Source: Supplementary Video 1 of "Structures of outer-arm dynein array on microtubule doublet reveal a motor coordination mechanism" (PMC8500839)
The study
The authors purify outer-arm dynein (OAD), a large three-headed motor complex, from cilia of Tetrahymena thermophila, and study its structure alone and in arrays on microtubule doublets, and how its motors work together.

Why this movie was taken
It is a test of the purified motor in a cell-free surface motility assay. OAD is adsorbed to the cover glass, unbound dynein is washed away and the surface is treated with casein. GMPCPP-stabilised microtubules made from bovine brain tubulin are bound in 1 mM ADP, then a solution with 1 mM ATP and 1 mM ADP is flowed in. Imaging is by interference reflection microscopy, in greyscale and without fluorescent labels; microtubules are the thin filaments. Single panel. The paper states acquisition at 13.5 Hz; the printed clock runs from 00:00 to 01:07 (presumably min:s) over 141 frames. Scale bar 5 µm. The OAD concentration used for this clip is not stated (the paper used 10 to 100 µg/ml). The paper mentions surface dirt particles, but no spots are labelled here.

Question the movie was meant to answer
Is the purified outer-arm dynein active, judged by how microtubules behave on a surface coated with it in ATP?

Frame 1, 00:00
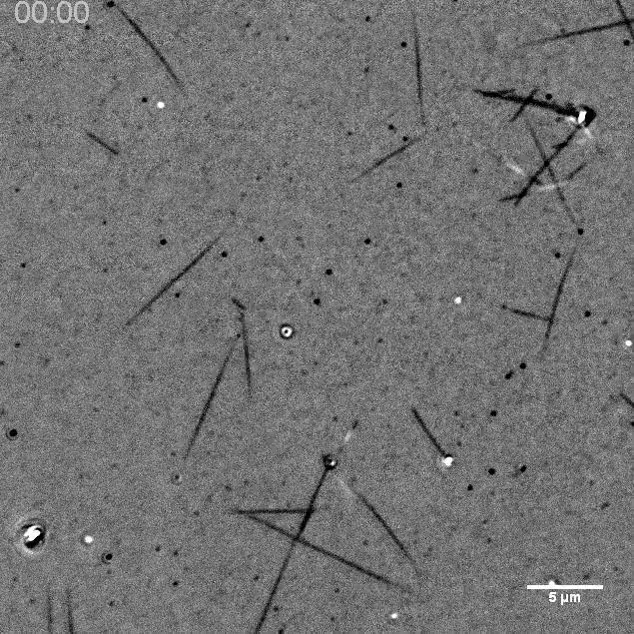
In the cilium, outer-arm dynein docks by its tail on one microtubule doublet, while its three AAA+ motor heads use ATP to step along the neighbouring doublet toward the minus end, making the doublets slide and the cilium bend. This assay reduces that to purified motors on glass and free microtubules. If the adsorbed dyneins keep working heads, they should push microtubules lengthwise, plus end leading, as known for minus-end-directed motors; inactive motors would hold them still or let them drift away.

The dynein itself is not resolved, so the microtubules report on it. They are straight, stiff filaments from about 2 to over 10 µm long, lying in all directions as expected when motors on the glass have no common orientation. Most are dark along much of their length, which in interference reflection means they are held close to the surface, probably by dynein heads. A few have bright stretches near large particles, suggesting those parts are raised off the glass. Several microtubules converge on such particles, perhaps dirt or aggregates that could snag them.

The free microtubules fade over about 1.5 to 2 µm or more at both ends, while one touching a particle ends sharply. Such fading would fit smear from gliding during the exposure, so the free ones may already be moving, but one frame cannot prove it or show that ATP has reached the motors.

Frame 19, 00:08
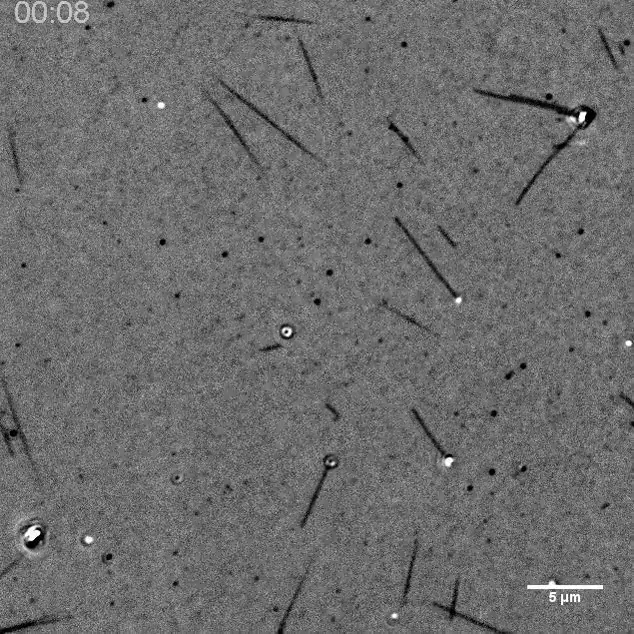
The adsorbed dyneins are working: they are driving microtubules across the glass, which inactive motors could not do. Almost every free microtubule has left its starting place, and others have entered, so this is traffic through the field rather than simple detachment. Most had already relocated within the first second or two, so ATP had probably reached the motors when the clip began.

The moving microtubules stay straight, dark and close to the surface while pointing in many directions. That argues against bulk flow, which would sweep them one way, and against free diffusion, which would let them tumble out of focus. Those that can be followed glide at about 7 µm/s, with many heads probably sharing each filament.

The exceptions support the snagging idea, and one capture happens in view. At 00:07 a microtubule of about 6.5 µm glides into the bright particle right of centre and stops within half a second, its leading end against the particle; it then lies still and straight. At the large aggregate, several short filaments lying across the captives slide away by 00:04, while the captives stay. One roughly 1 µm fragment above the dark-ringed particle slows from about 4 µm/s and then sticks. These failures look local, from adhesion or perhaps inactive heads.

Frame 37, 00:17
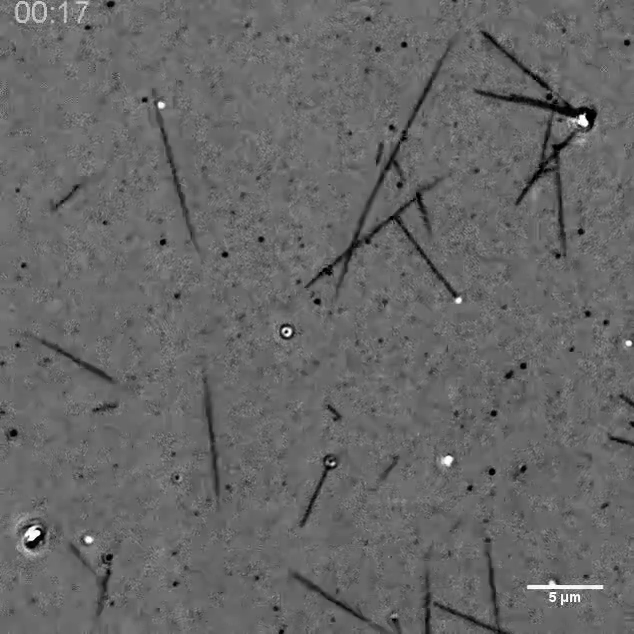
The adsorbed dyneins now show sustained collective drive: they push single microtubules lengthwise right across the field. One long microtubule enters at the lower left and crosses to the right edge, while another of over 15 µm runs toward the top as shorter ones glide down past it. These paths give roughly 7 to 10 µm/s by the printed clock. A filament of about 4 µm travels nearly as fast as the long one, so speed is probably set by the heads' ATP cycle rather than by drag or head number. Heads that detach quickly after each stroke would hinder each other little.

Some snags are reversible. The microtubule held at the lower bright particle comes away at 00:11, just as another glides over it, and runs on forward past the particle, as if heads were still pushing it. Another becomes caught at the large upper-right aggregate, tip first, and stays. A short fragment paused beside the central particle slides about 11 µm away between 00:09 and 00:12 and stalls again, while the fragment above the dark-ringed particle stays put. Other microtubules cross trapped ones and continue, supporting local adhesion rather than widespread motor failure.

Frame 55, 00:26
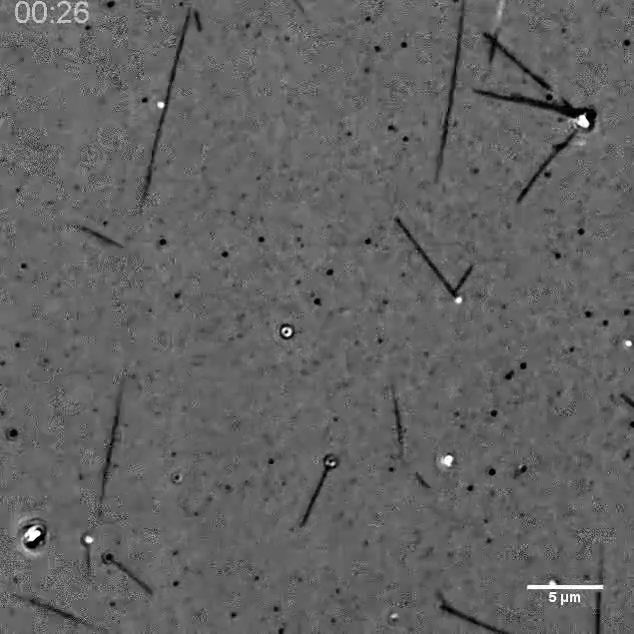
The adsorbed dyneins keep driving microtubules at full speed, and one filament shows how the push is applied. A roughly 12 µm microtubule enters at the lower left near 00:21 and runs to the top by 00:26 at about 8 to 9 µm/s, with its rear end passing through places its tip had just occupied. Following its own track while curving only slightly is what many heads, distributed along its length, should produce; sideways drift would not.

Short microtubules fare less evenly. A fragment of about 1.5 µm between the dark-ringed and lower bright particles rests from 00:21 to 00:24, is shifted about 2.5 µm just as another microtubule glides across it near 00:25, and rests again. So few heads probably reach it that one sticky contact can halt it, and a collision may free it.

Capture stays local. By 00:20 a fragment has lodged at the bright particle right of centre, and a filament of about 4 µm has glided tip first into the small lower-left particle, which an earlier microtubule had passed without stopping. Fewer free microtubules remain at 00:26, but those still glide, so this looks like changing supply rather than failing motors.

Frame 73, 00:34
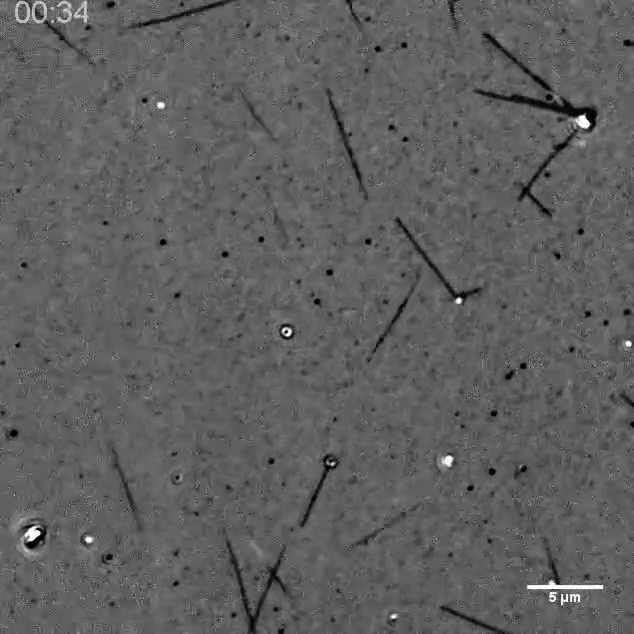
The adsorbed dyneins are driving microtubules in different directions over the same patch of glass, so each microtubule's own polarity probably steers it, with heads swivelling on flexible tails to match. Around 00:28, below centre, a roughly 8 µm microtubule gliding left crosses a slightly longer one gliding down. Both carry on at about 7 to 9 µm/s, while a third of about 13 µm travels diagonally at 8 to 9 µm/s. One must ride over the other, losing heads briefly at the crossing, and those elsewhere along it probably keep up the drive.

New microtubules enter soon after 00:26, supporting fluctuating supply over motor rundown. The filament held at the small lower-left particle leaves at 00:29 as another glides close by, and runs on forward past the particle, so that hold too was temporary and the heads were probably still pushing. At the bright particle right of centre the longer captive stays fixed, but its short partner shortens from about 2 to 1 µm at 00:31, as other microtubules pass, and then fades, so it has probably tilted off the glass. The differently angled short filament there at 00:34 is a newcomer that glided in from the right.

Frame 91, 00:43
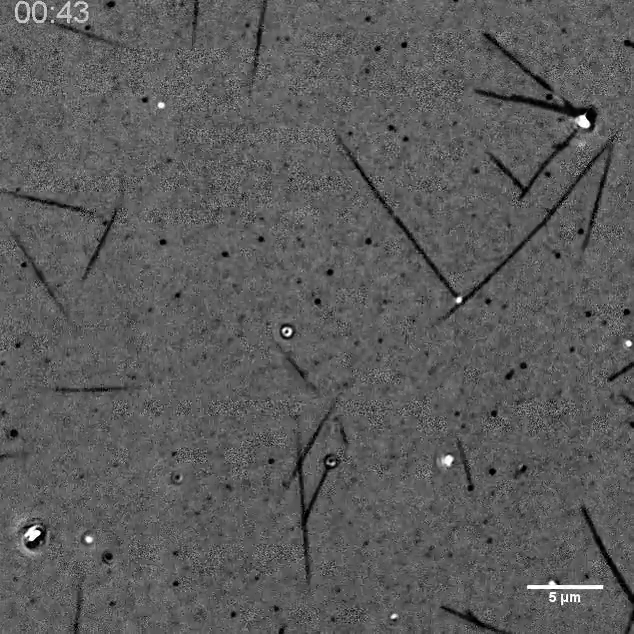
The adsorbed dyneins still show no rundown: one roughly 16 µm microtubule enters from the lower left and runs toward the upper-right aggregate between 00:40 and 00:43 at about 8 to 10 µm/s. It brushes the bright particle right of centre without being caught, although the captive remains there; that captive's short partner came free at 00:35 and glided away. Capture is probably a matter of chance; a long filament, with many heads pushing, may also pull through a weak contact.

The captive there seems to have doubled in length by 00:43, but at 00:42 a second microtubule of about 7 µm overlaps it. That one has glided along it and now continues beyond its far end.

Near the aggregate, a short filament that had run under or over a captive by 00:34 stays stalled at the crossing for about 8 seconds, later with its front part bright and raised. Between 00:42 and 00:43 it slides lengthwise through to the other side, its raised stretch now dark, so the front has probably settled onto heads that could pull it across. Crossings are therefore not always free for a short filament.

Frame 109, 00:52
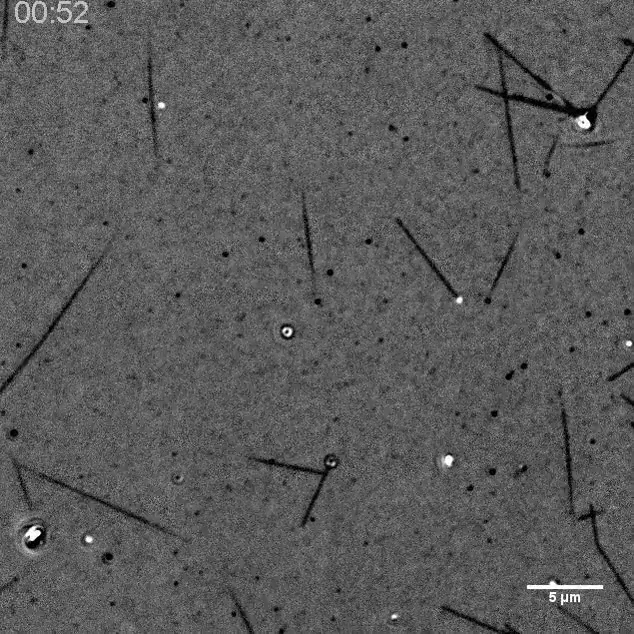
The adsorbed dyneins hold a steady pace on long filaments: a microtubule of about 14 µm glides down the left side at nearly 9 µm/s between 00:49 and 00:50, and again between 00:50 and 00:52, its trailing end following the leading end's track. Constant speed along one line, with no pauses, suggests that heads all along the filament share the push. Not every filament does this: one of about 5 µm slows from about 9 to 2 µm/s as it nears the captive at the dark-ringed particle, probably meeting poor drive or sticky glass.

Snags keep turning over. The captive at the bright particle right of centre is back to its original length by 00:44, confirming that its apparent doubling was a passing microtubule. The short filament near the aggregate has gone too. The longer captive beside it bends and then comes away by 00:52, while another microtubule emerges lengthwise from the aggregate's far side.

At lower right, a microtubule that had lain still and nearly straight since about 00:40 becomes kinked at 00:50, in the same half second that a short gliding fragment runs into its free end. The collision probably bent it, pushing the tip sideways by under 1 µm.

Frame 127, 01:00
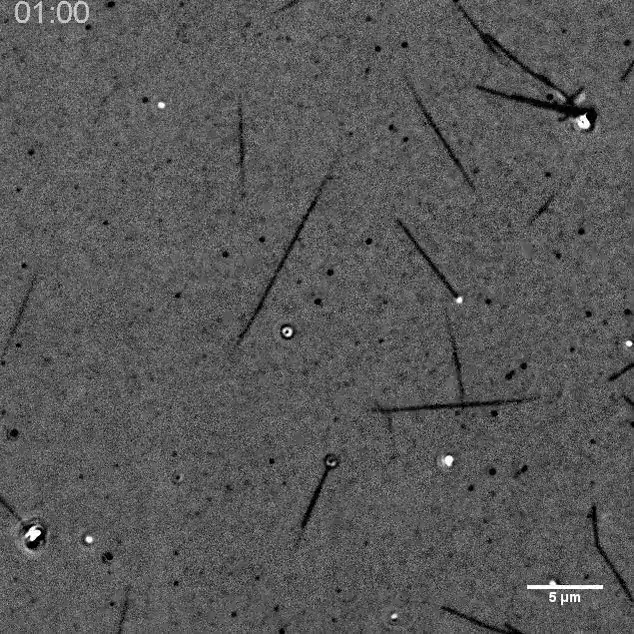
The adsorbed dyneins drive long microtubules at full speed but some short ones much more slowly, which suggests that a filament needs enough heads beneath it. A microtubule of about 10 to 12 µm glides from lower right to upper left between 00:53 and 00:57 at roughly 8 to 10 µm/s, while a fragment of about 1.5 to 2 µm below the upper-right aggregate creeps along its own axis at only about 1 µm/s from 00:56, in fits and starts. Another fragment below centre advances unevenly, if it is the same one throughout. Single outer-arm dyneins are reported to be processive only at low ATP (PMC9537190), so very short filaments may often have too few attached heads for continuous drive, though local sticking could also slow them. My earlier claim that head number matters little therefore holds only for longer filaments.

The 5 µm microtubule at the dark-ringed particle below centre slides on past it at about 3 to 5 µm/s by 00:53 and moves away, leaving the captive in place. At lower right, the fragment across the captive's free end has advanced and then stopped, with a bright, raised stretch beyond the crossing. The kink stays unchanged, so it is a static bend rather than ongoing buckling.

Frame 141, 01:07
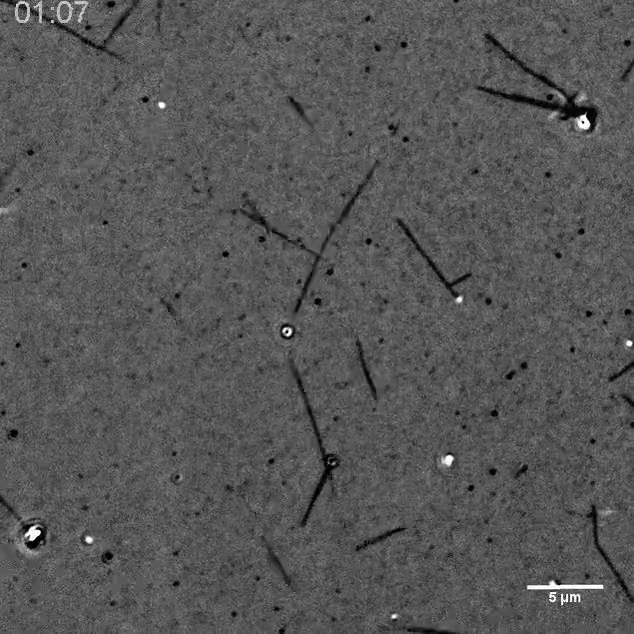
The adsorbed dyneins stay active to the end: three microtubules of roughly 9 to 15 µm, heading in different directions, still glide at about 7 to 10 µm/s, with no rundown over 67 seconds. The longest slides over the captive at the bright particle right of centre between 01:03 and 01:05 without clear slowing and without dislodging it.

Short filaments remain uneven. One of under 2 µm works its way past the central ringed particle at about 1 to 3.5 µm/s. The fragment that had been creeping below the aggregate takes off just after 01:00, runs at about 6 to 7 µm/s, nearly the speed of long filaments, and by 01:02 stops with its leading tip against that captive. A very short filament can therefore be driven fast; its slowness was intermittent, which fits heads that attach only some of the time, or local sticking.

At the dark-ringed particle, a roughly 8 µm microtubule slides past by 01:07 while the captive stays.

So purified outer-arm dynein is active and drives sustained gliding. This clip does not reveal microtubule polarity or individual head steps.

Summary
In the cilium, outer-arm dynein's heads use ATP to slide one doublet along another. Here purified dynein on glass pushes free microtubules lengthwise. By 00:00 the microtubules were already held near the surface, and they were moving within the first second or two. From 00:08 to 01:07 they kept crossing the field in many directions. Longer ones ran at about 7 to 10 µm/s, each trailing end following its leading tip's track. Filaments crossed one another around 00:28, and one passed over a captive at 01:03 to 01:05, without clear slowing, but a short one stalled at a crossing from 00:34 to 00:42. Short fragments moved unevenly, probably because few heads reached them. Particles caught microtubules by their leading ends. Several holds were temporary, while the captive at the bright particle right of centre stayed from 00:07 to the end. Gliders fade over about 2 µm at each end and captives end sharply, so the fading is motion smear, and apparent lengths of moving filaments are somewhat too long. Filament numbers fluctuated, but speed showed no rundown.

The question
Yes, the purified outer-arm dynein is active, and the movie answers this clearly at the qualitative level. Between 00:00, 00:17, 00:34, 00:52 and 01:07 nearly all free microtubules are replaced, and frames between them show lengthwise gliding, for example at 00:21 to 00:26, 00:40 to 00:43 and 00:53 to 00:57. Simultaneous travel in different directions argues against flow, and tracking along each filament's own axis argues against diffusion. Attribution to dynein and ATP rests on the preparation, because this clip has no ATP-free or dynein-free control. It does not show direction relative to microtubule polarity, the active fraction, or how the three heads cooperate.

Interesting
First, short fragments (roughly 1 to 2 µm) switch between rest, creeping and fast runs, whereas most longer filaments run steadily. One crept at about 1 µm/s and then ran at 6 to 7 µm/s around 01:01. This suggests intermittent head attachment rather than a slower motor; single outer-arm dyneins are reported to be processive only at low ATP (PMC9537190). Length is not everything, since a 5 µm filament slowed to about 2 µm/s near 00:51. Moderately sure of the pattern, less of the cause, since sticking could mimic it. Test: plot speed and pausing against length at several dynein densities.

Second, long gliders cross others without clear slowing, suggesting that remaining heads compensate for those lost at the crossing, while the short filament near the aggregate stalled for about 8 seconds with its front raised. Fairly sure of the crossings, unsure of the mechanism. Test: measure speed through crossings against length, at higher frame rate and lower dynein density.

Third, the captive right of centre glided in, stopped with its leading end at the particle and stayed straight for 60 seconds on glass where others glide. Heads pushing a blocked filament should tend to buckle it, so it may be stuck along its length or pushed too weakly. Two other captives, released at 00:11 and 00:29 as neighbours glided against or close by them, ran on forward, as if heads were still pushing. The cause of release is a guess. Test: cut the captive near the particle with a laser and see whether the freed part glides on.

